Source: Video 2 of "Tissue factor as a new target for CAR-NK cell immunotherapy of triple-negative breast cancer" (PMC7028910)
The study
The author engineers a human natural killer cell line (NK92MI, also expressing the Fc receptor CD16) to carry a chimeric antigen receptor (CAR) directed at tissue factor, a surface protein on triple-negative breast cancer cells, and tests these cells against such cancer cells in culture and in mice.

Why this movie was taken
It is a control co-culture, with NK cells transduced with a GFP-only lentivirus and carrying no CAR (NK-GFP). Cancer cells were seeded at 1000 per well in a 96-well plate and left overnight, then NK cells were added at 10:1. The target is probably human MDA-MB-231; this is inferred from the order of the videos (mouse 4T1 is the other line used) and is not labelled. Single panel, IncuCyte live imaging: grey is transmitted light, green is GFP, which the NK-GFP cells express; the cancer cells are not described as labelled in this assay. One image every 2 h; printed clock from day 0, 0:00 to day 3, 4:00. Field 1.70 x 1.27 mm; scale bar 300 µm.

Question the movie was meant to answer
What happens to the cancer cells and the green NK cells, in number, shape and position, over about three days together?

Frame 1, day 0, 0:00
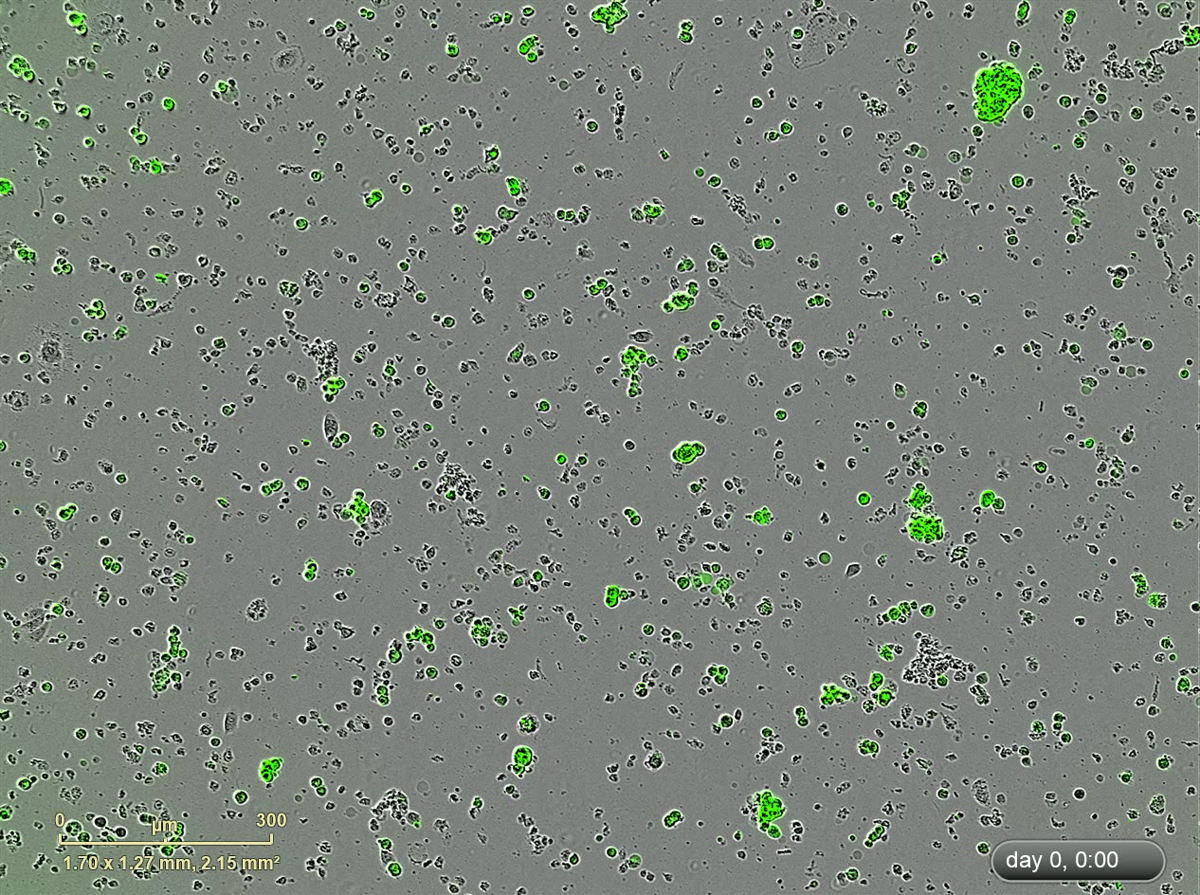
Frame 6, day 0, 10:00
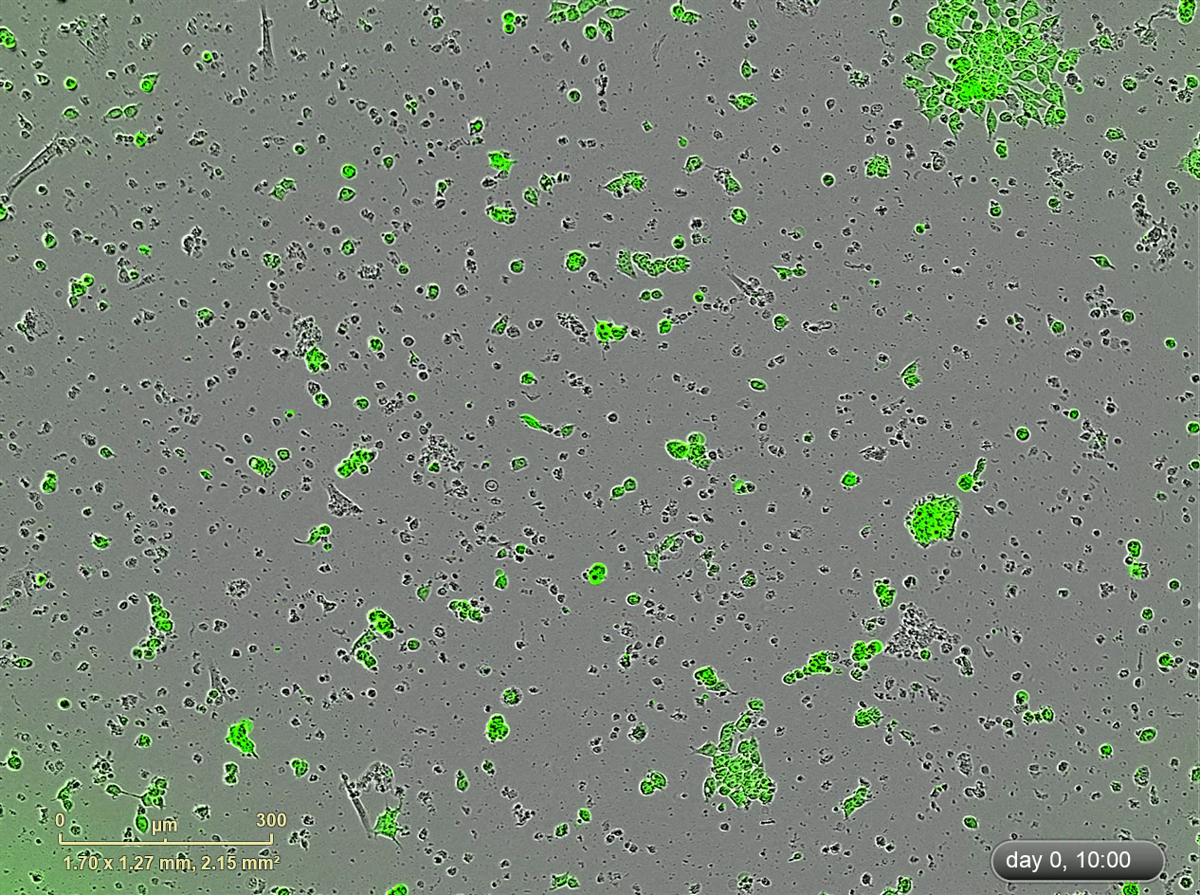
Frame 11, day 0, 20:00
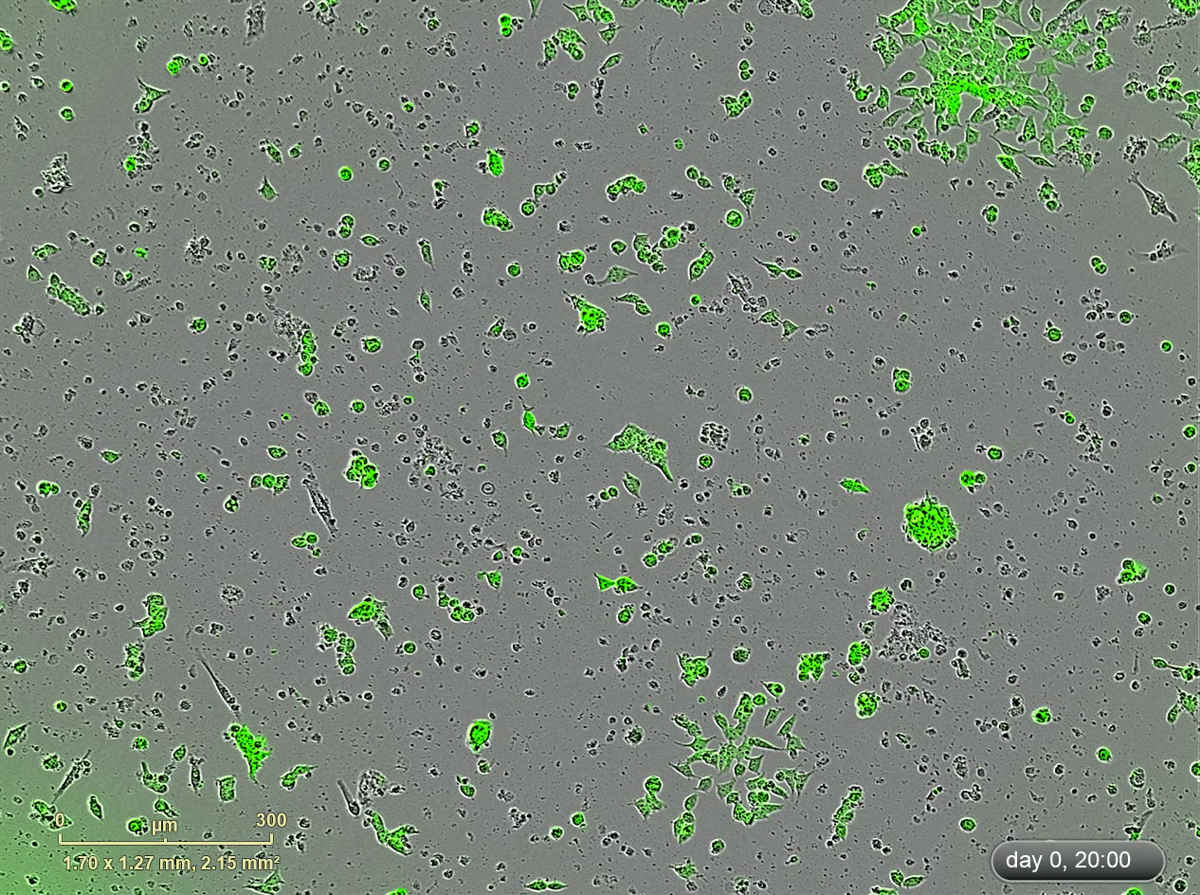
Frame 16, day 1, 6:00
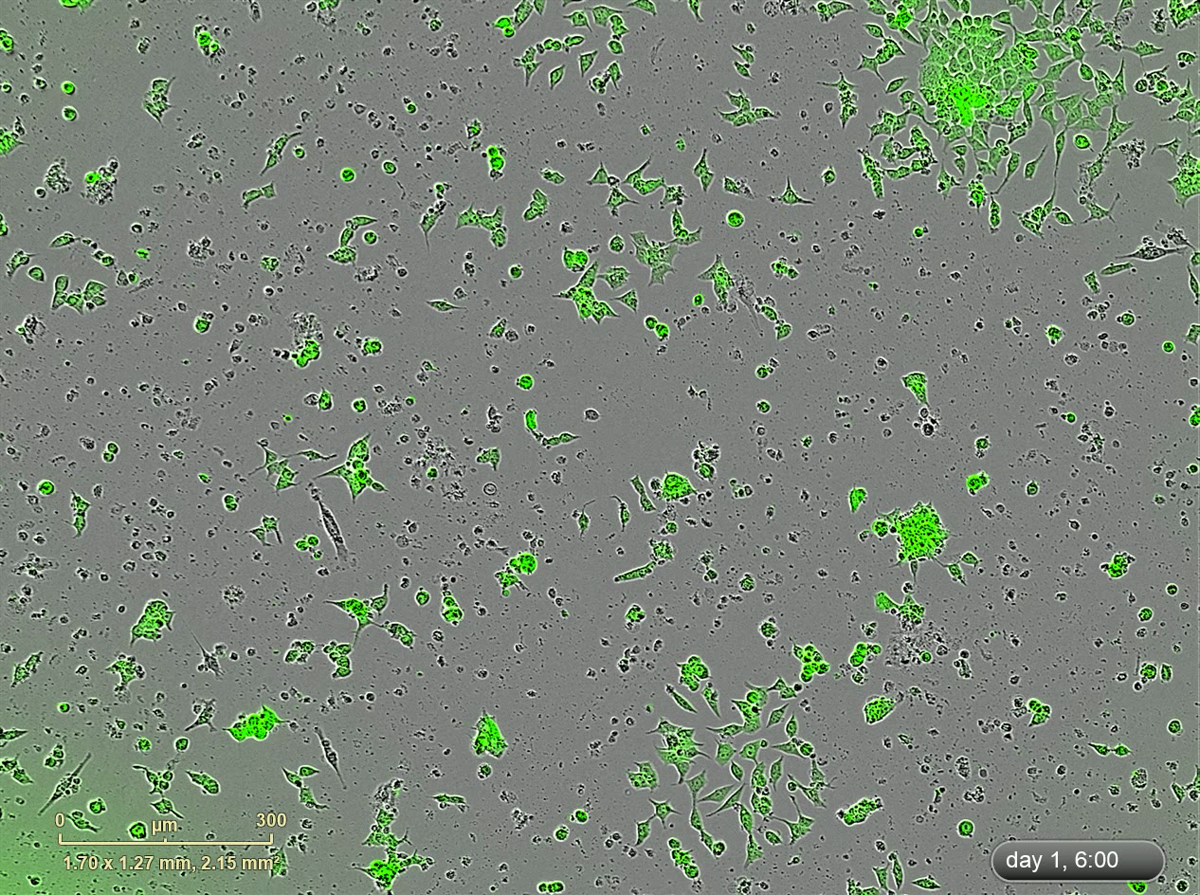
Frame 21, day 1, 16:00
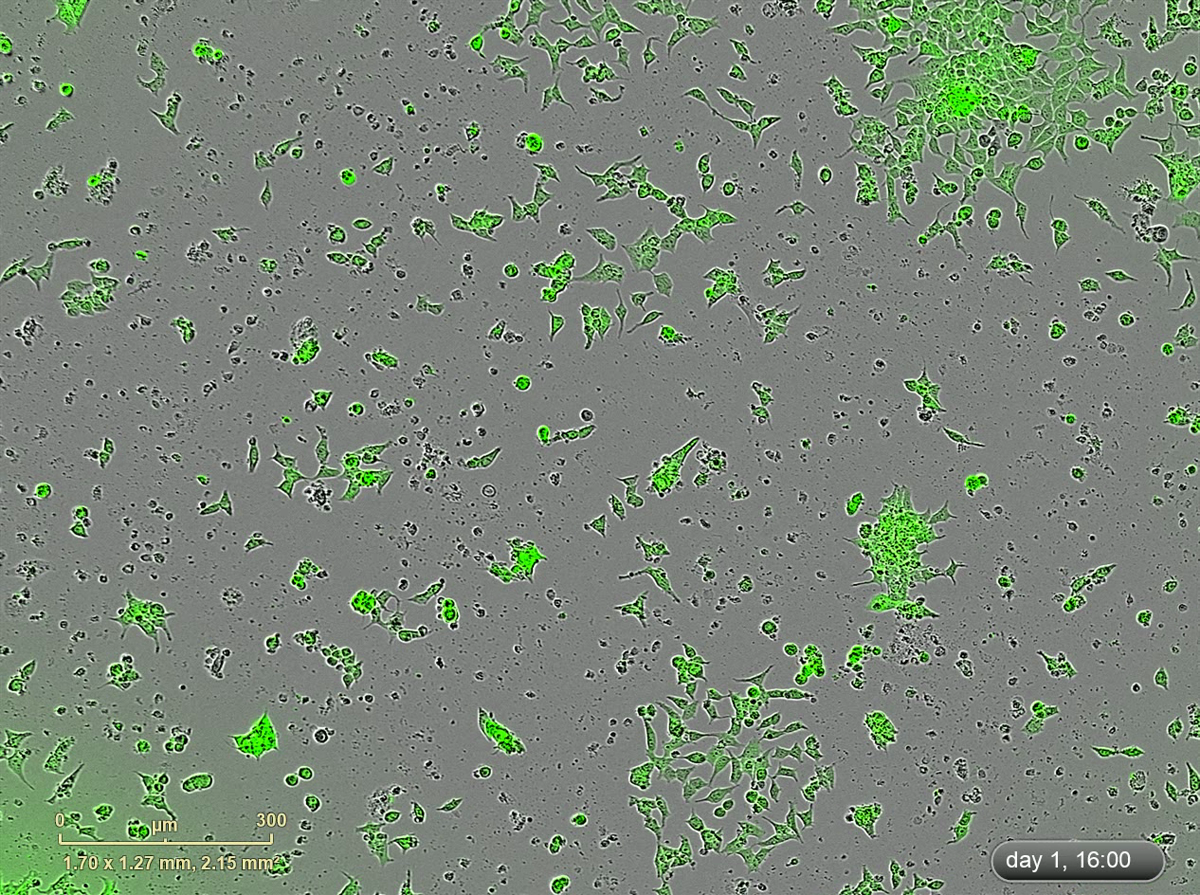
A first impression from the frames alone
The GFP-positive 'NK-GFP' cells become adherent, cobblestone-forming cells, so the control may not consist mainly of NK cells. Frames show GFP-bright balls opening into angular, pointed and polygonal cells that hold coherent sheets for two days. Established knowledge: NK-92 lines grow as suspension aggregates and do not normally form epithelial-like sheets. The cells come directly from balls that were already bright at the start, so cancer cells acquiring GFP is an unlikely source. Inference: an adherent passenger, such as GFP-carrying virus-packaging cells, or an unusual adherent NK variant. Either would change what this co-culture controls for.

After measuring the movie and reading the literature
Control "NK cells" spread like an adherent line
In both control films many of the green cells labelled as natural killer cells flatten out of floating clumps into attached, tightly packed patches, so the control stock probably contained another, adherent cell line, and part of the growth the paper credits to surviving cancer cells is growth or spreading of these green cells.

What is missing comes first: no staining, genotype or NK-GFP-only well exists, so what these cells are, and why, is untested. What they do is seen.

In Video 2 GFP-bright balls settle, push out pointed cells within hours and open into polygonal patches. Scored by eye at the same sites, frames 3 and 20, flat or pointed green cells came from 7 of 9 clumps in Video 2, about 7 of 10 in Video 4 (same stock, mouse 4T1 targets), and 0 of about 15 still visible in the two NK-CAR movies. Large cobblestones are fewer: one big patch in Video 2, with a network from a second ball, and a joined sheet in Video 4. The biggest Video 2 patch grew from 7,807 to 116,019 um2 before the frame-25 stage jump. NK-CAR clumps stay grainy, merge and drift. The behaviour therefore follows the NK-GFP stock, not the target cell, in four single wells.

Two measures disagree. Footprint at a fixed site doubled in only 1 of 11 Video 4 clumps, and the green share of cell area in Video 4 ends at 0.53, like the CAR movies. Only in Video 2 does it climb steadily, 0.40 to 0.85.

Best reading, inferred: the stock carried an adherent non-NK population (about 85%), most likely 293-family cells (about 65%). The paper gives a route: virus made in 293TN, raw supernatant on the NK cells, about 10% transduction, then puromycin and G418. Established knowledge says 293TN resists G418; producer cells integrate their own vector. GFP-positive 293AD in Fig S2 look similar, and NK-GFP spheres in S4c are unlike the other NK aggregates, although Fig 1D NK-GFP looks ordinary and saturation may smooth S4c. 'Mainly not NK' goes further than the movies: many small round dim cells remain. A true adherent NK variant (about 7%) or a labelled cancer line in the stock (within about 6%) stays open. CAR-NK cells might also kill such contaminants in their own wells.

The paper reads the growth in Videos 2 and 4 as cancer cells proliferating. At least part of it, clearest in Video 2, is green cells spreading, so those videos are weak evidence that CAR-free NK cells do not kill. Figs 3-5 name other controls in their legends and are not touched. Nearest opened paper: a cell-line contamination survey; what is new is only this case.

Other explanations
1) True NK92MI that became adherent (GFP-only vector, low serum, no CAR): about 7%. CAR-NK in the same described medium and plate type do not spread (0 of about 15), and cobblestones are epithelial-like; not excluded without CD45/CD56. 2) GFP-labelled cancer cells: about 6%. The lab had MDA-MB-231/Luc+GFP. Against as the seeded target: same green cells in the 4T1 well, start as floating green balls, GFP-negative spindle cells present, and about 67 cancer cells expected per field (inference from 1000/well) against roughly 187 seeds in one patch (approximate). As a contaminant of the NK stock it cannot be told from 293 by shape. 3) Targets infected by residual virus: about 1%; green precedes spreading. 4) Green NK cells or glow lying on unlabelled flat cells: about 1%; flat cell bodies themselves are filled with green. 5) Display or stage artefact: excluded for frames 1-24.

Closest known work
Nearest opened: PMC5575032, >20% of 482 tumour lines misidentified or contaminated, one sample noticed by two morphologies; same kind of problem, not an engineered NK line or a killing-assay control. PMC12159608 (opened): producer cells integrate their own vector; gives a way for carried-over producers to persist, reports no carry-over into targets. PMC13193545 (opened): VSV-G vector expression is lost in NK92 but stable in HEK293T; explains selection pressure, no contamination. PMC7028910 (source, opened): same movies, reads the growth as cancer cells. PMC6927467 (listing only): NK cells resist transduction. What is left as new: only this case, in these two control videos. Searches 26, 27, 28, 30, 31, 36, 37 found no report of it; open-access titles and abstracts only.

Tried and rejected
Footprint ratio at a fixed site as an automatic classifier: fails in Video 4 (1 of 11 doubled although most sites show flat cells) because clumps had already begun to flatten at frame 3, GFP thins, and clumps move; eye scoring used and labelled so. GFP+ share of cell area: supports Video 2, not Video 4. Solidity of green objects: no separation. Round-cell sizing: too few green singles. Half-max green object area (86 and 98 um2 against 66 and 58 um2, frames 1-2): weak, scaling- and clump-dependent. Integrated GFP: saturated, not used. Frames after 25: not counted. Late Videos 3 and 4 show a granular carpet resembling microbial overgrowth, unproven; it starts after the spreading. Cancer-cell survival not quantified: unlabelled cells cannot be told from GFP-dim ones.

